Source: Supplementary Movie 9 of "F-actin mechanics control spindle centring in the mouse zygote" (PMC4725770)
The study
The authors fertilise mouse oocytes in vitro, film the one-cell embryos live by spinning disk confocal microscopy, and test what actin, microtubules and the mechanics of the cell cortex do in positioning the chromosomes and spindle for the first embryonic division. At this stage the DNA from the egg and the DNA from the sperm are in two separate nuclei, called pronuclei.

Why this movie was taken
It is the untreated control for the first mitosis. The embryo expresses His-RFP (histone fused to red fluorescent protein, shown in purple), which marks the DNA, overlaid on transmitted light (grey). The purple signal is a Z-projection over 20 µm. Single panel. Filming runs from about nuclear envelope breakdown (NEBD) until anaphase, one picture every 30 min, 7 frames, so about 3 h. No clock is printed. Scale bar 10 µm.

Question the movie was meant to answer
How do the maternal and paternal chromosomes behave during the first mitosis, where in the embryo are they over time, and how long does each step take?

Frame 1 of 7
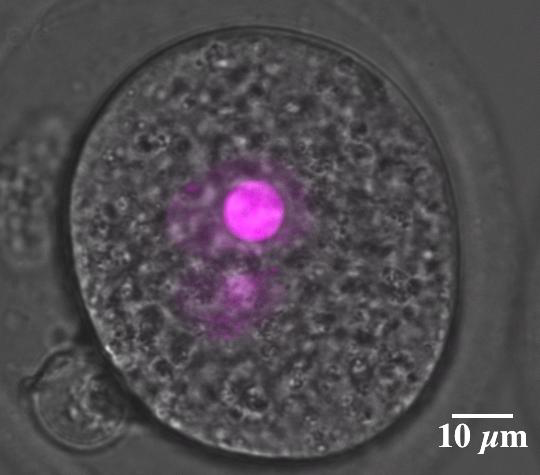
This mouse zygote holds the two parental genomes in separate pronuclei and must bring them together on one division plane. Unlike the egg's eccentric meiotic divisions, which pinched off the small polar body still beside it, the first mitosis normally splits the cell into two roughly equal halves, so the chromosomes must lie near the centre. From other work, mouse zygotes lack centrioles and build the spindle from many microtubule-organising centres, while cytoplasmic actin, microtubules and cortical mechanics can all affect its position. This untreated embryo sets the normal timing and path.

The zygote is probably in late G2 or at the very start of mitosis: histone signal still fills two neighbouring rounded territories, with no condensed chromosomes resolved, so the envelopes are probably intact or only just failing. The pronuclei already sit close together near the middle, slightly toward the polar-body side, so much of the centring precedes mitosis. The intense, smooth 10-µm sphere in the larger pronucleus is probably a nucleolus precursor body loaded with excess His-RFP, not compacted chromosomes; the other pronucleus has a weaker patch. The larger one is probably paternal and the smaller, nearer the polar body, maternal, but His-RFP cannot distinguish parental origin.

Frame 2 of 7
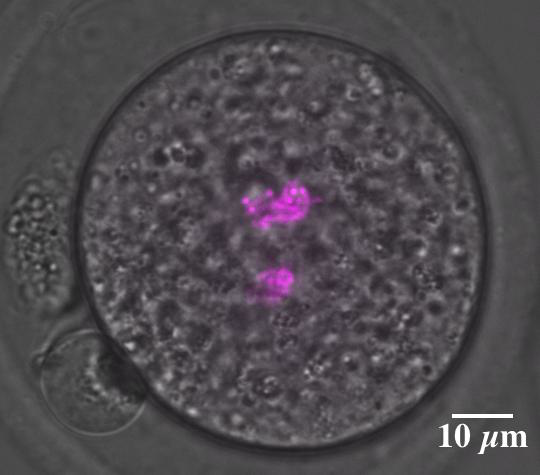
The zygote has entered mitosis within this 30 min: both pronuclear envelopes have broken down and each parental genome has condensed into its own chromosome cluster. The diffuse histone territories are gone, replaced by compact clumps with rod-like and dot-like pieces. The bright sphere has vanished too, as expected if it was a nucleolus precursor body that dissolved. A faint His-RFP haze now tints the cytoplasm, probably the freed nuclear pool.

The genomes share a cytoplasm but have not mixed: the clusters remain about 13 µm apart, so breakdown alone does not unite them. In other mouse zygotes, microtubules first assemble separately around each genome; that may be happening here, but the spindle is unlabelled.

The pair's midpoint shifted from about 5 µm off-centre to within about 1 µm, completing the centring. The cell also became rounder, consistent with the cortex stiffening at mitotic entry, though tension is not measured.

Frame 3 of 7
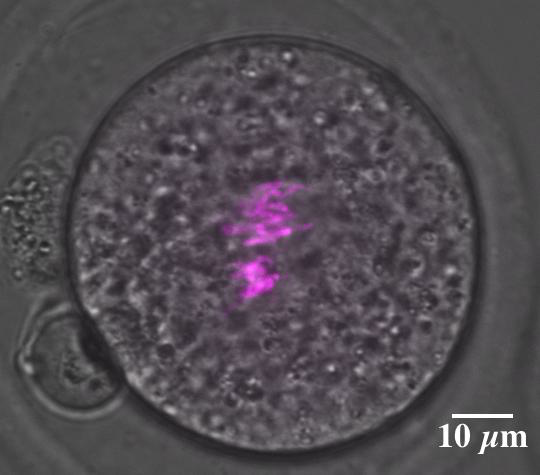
The two parental genomes are now being drawn together side by side, probably in prometaphase, as spindle microtubules capture and orient the chromosomes. The clear gap between the clusters has narrowed from roughly 6-7 to 2 µm while their centres have closed from about 13 to 10 µm, so the clusters have both approached and spread toward each other. Measured from the cell centre, the facing edges of the larger and smaller cluster advanced about equally. The genomes therefore adjoin but still look distinct, though the Z-projection hides any separation in depth.

In the larger cluster, the tangled clumps have become rods lying nearly parallel, across the line joining the genomes. This suggests a spindle axis along the rods, with the genomes side by side on a future plate; in other mouse zygotes, each genome first builds its own bipolar array and the two arrays then align pole to pole (PMC8563290). Several chromosomes still stick out, and the smaller cluster is a denser clump with its elongated pieces tilted to the rods of the larger one, so congression is incomplete.

The pair stays within about 2 µm of the cell centre, so its central position is being maintained while the chromosomes reorganise.

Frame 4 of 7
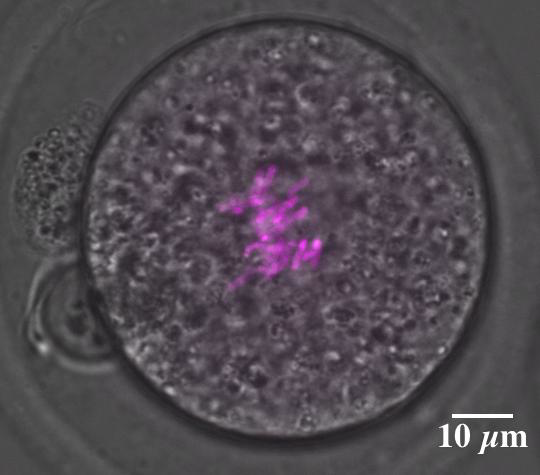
The two parental genomes have now met in one continuous chromosome group, 60-90 min after envelope breakdown, but it still looks like two lobes side by side. The roughly 2 µm gap has closed, yet His-RFP signal dips to about half where it lay, so the genomes may touch without mixing. His-RFP cannot tell which lobe is which, and projection may add overlap, but in other mouse zygotes two aligned microtubule arrays keep the genomes separate through the whole first mitosis (PMC8563290).

Joining has not produced a tight plate. Separate rods lie on both sides of the denser core, across a band about 16 µm wide. Many chromosomes may still be captured or moving along spindle microtubules toward the equator, as in prometaphase; but long arms can also project from centromeres already at the equator, and these are unlabelled.

Many rods remain roughly parallel but now lie more steeply than before. The polar body's small shift around the cell goes the other way, so whole-cell rotation does not explain it; the spindle axis may be reorienting as two arrays align. The order in frame 3 was therefore not yet a settled axis.

The group stays within about 2 µm of the centre, in a still round cell, so positioning holds during this rearrangement.

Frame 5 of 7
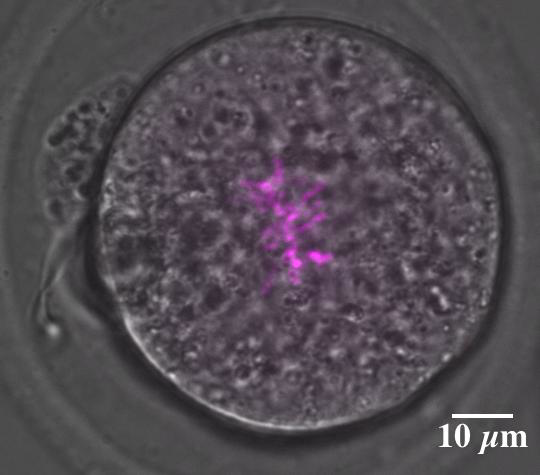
The zygote has its chromosomes loosely arranged at the spindle equator, in late prometaphase or in a metaphase whose arms still spread widely. The dense middle of the group has thinned into an irregular line about 16 µm long, the first hint of a plate. Rods still project from both sides, many slanting across that line, and the full band is about 15 µm wide, hardly narrower than before. A bright compact piece lies about 5 µm off the line, possibly a chromosome that has not congressed. This fits chromosomes being pulled toward both poles, with the spindle axis running across the line, but neither microtubules nor kinetochores are labelled.

No gap splits the group into two sets, so anaphase has not begun 90-120 min after envelope breakdown. That is not unusual: in other mouse zygotes the median wait is 96-111 min, attributed to late activation of the APC/C, the ligase that triggers anaphase (PMC5575289). Inhibiting the spindle checkpoint kinase Mps1 shortened it by only about 10 min there and not significantly in another study (PMC10965688), so waiting here need not mean faulty attachments.

The focal plane or cell orientation has changed, judging by the polar bodies, so some of the thinning and dimming may be chromosomes seen differently or lying outside the projection.

The whole cell moved about 2 µm and its chromosomes moved with it, staying about 2 µm from its centre. Central positioning therefore persists while alignment continues.

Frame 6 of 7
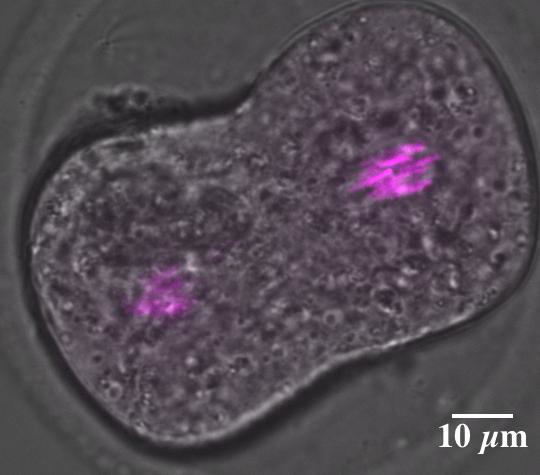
The zygote has separated its chromosomes and begun cytokinesis, all within one 30-min interval, 120-150 min after envelope breakdown. Two compact His-RFP sets now lie about 43 µm apart. The space between them is not quite empty: a faint His-RFP patch with a dimmer streak lies about 11 µm from the centre of the fainter set, toward its sister. It is probably trailing or lagging chromatin, partly out of focus, but too weak to be certain. Anaphase began soon after frame 5, since the sets had time to part this far and the furrow to form. How long metaphase lasted cannot be read, because frames 4 and 5 may already have been metaphase. The sets moved apart roughly across frame 5's irregular line, supporting the spindle axis inferred there.

The sharper set still shows parallel rods along the separation axis, as expected if kinetochores lead and the long arms of telocentric mouse chromosomes trail. Such wide separation probably required spindle elongation as well as poleward pulling.

The cell has lengthened from about 66 to 83 µm and narrowed at its waist to about 45 µm, presumably through an actomyosin ring. The furrow is deeper on the polar-body side. It lies nearly midway between the sets, giving lobes within about 6% of each other in area: central positioning has become near-equal cleavage.

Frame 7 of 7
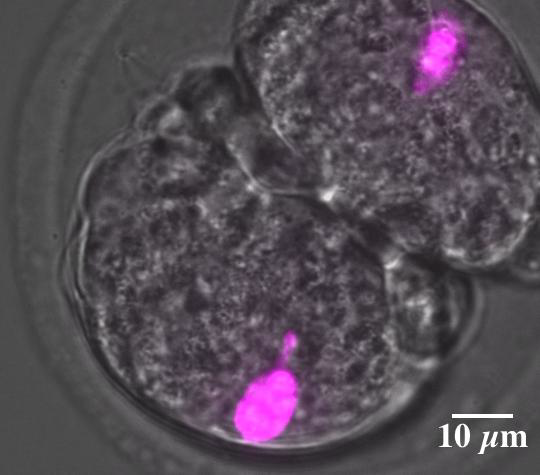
The zygote has become a two-cell embryo 150-180 min after envelope breakdown: a membrane boundary now separates two blastomeres, though abscission cannot be judged. The daughter genomes are probably in late telophase, rebuilding nuclei. The parallel rods have merged into compact, lumpy bodies, and stronger chromatin signal above a weaker cytoplasmic haze fits His-RFP re-entering sealed nuclei, though depth changes could contribute.

The genomes have moved from about 43 to 64 µm apart. The fully visible blastomere, about 50 µm across, carries its nucleus almost against the cortex opposite its sister, so central spindle positioning does not mean daughter nuclei form centrally; they may recentre later.

Each nucleus has a tail pointing roughly toward its sister, a short one on the partly visible blastomere's nucleus and a longer one, ending in a knob, on the nucleus at the cortex. The knob lies about 12 µm from its nucleus's centre, close to the 11 µm of the faint patch beside the same chromosome set in frame 6. It is therefore probably that lagging or trailing chromatin, now joined to the nucleus by a thin strand, though a broken bridge could look alike. The division axis has turned about 35°, probably because the embryo rotated and settled inside its zona. Small bodies in the cleft are probably polar bodies or fragments.

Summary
The mouse zygote brings two separate parental genomes onto one central division plane, then divides nearly equally. At 0 min the pronuclei lay side by side about 4-5 µm off-centre, so most centring preceded filming. By 30 min both envelopes had broken down, and the genomes formed separate condensed clusters whose midpoint was within about 1 µm of the centre. At 60 min they still looked distinct, with many rods lying parallel, probably along spindle microtubules. At 90 min they formed one continuous group that still dipped where the gap had been. At 120 min this had thinned into an irregular line, with chromosomes still projecting from both sides. From 30 to 120 min the group stayed within about 3 µm of the cell's centre, measured in two dimensions. By 150 min two sets lay about 43 µm apart, with faint chromatin probably trailing one of them, as a furrow, presumably actomyosin-driven, closed near the midpoint between them. By 180 min two blastomeres held compact, probably re-forming nuclei about 64 µm apart. Spindle, actin and cortical tension were unlabelled, so the forces remain inferred.

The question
The movie answers this partly. Position is clearest: the genomes start nearly central, complete centring around NEBD and stay central until anaphase (frames 1-5), then separate into opposite halves (6-7). Behaviour is fairly clear: two clusters remain distinct 30-60 min after NEBD (frame 3), join by 60-90 min (frame 4) and align loosely (frame 5), then segregate (frame 6). Which genome is paternal, and whether the two mix after joining, cannot be seen; in other mouse zygotes two aligned spindle arrays keep them apart (PMC8563290). Timing is coarse. NEBD falls between frames 1 and 2 and anaphase onset between 5 and 6, so NEBD to anaphase lasts 90-150 min, in line with medians of 96-111 min in other control zygotes, where late APC/C activation is thought to set the length (PMC5575289). Metaphase duration and segregation speed are unresolved, because loose groups in frames 4-5 could be prometaphase or metaphase, and this is one embryo.

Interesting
Each daughter nucleus carries a tail toward its sister, one ending in a knob (frame 7). A faint patch lies about 11 µm from the corresponding chromosome set in frame 6, and the knob about 12 µm from its nucleus, so lagging chromatin is likely; a broken bridge or slow-retracting arms remain possible. I am confident of the tails, less so of the faint patch and their cause. Imaging every minute through the full depth, with centromere and lamin markers, would distinguish these and show any micronuclei.

One daughter nucleus forms almost against the cortex farthest from its sister. Long spindle elongation or astral pulling could carry it there, or cytokinesis could reshape the cell around it. I am confident of the position in this plane, unsure of the mechanism. Labelled microtubules, dynein inhibition and longer filming would test this and reveal later recentring.

One pronucleus holds an intense His-RFP sphere that the other lacks (frame 1). Nucleolus precursor bodies may differ in how much free histone they store, but expression level or projection depth could explain it. Confidence in a parental difference is low. Parent-specific DNA labels, a nucleoplasmin-2 marker and lower His-RFP doses would test it.

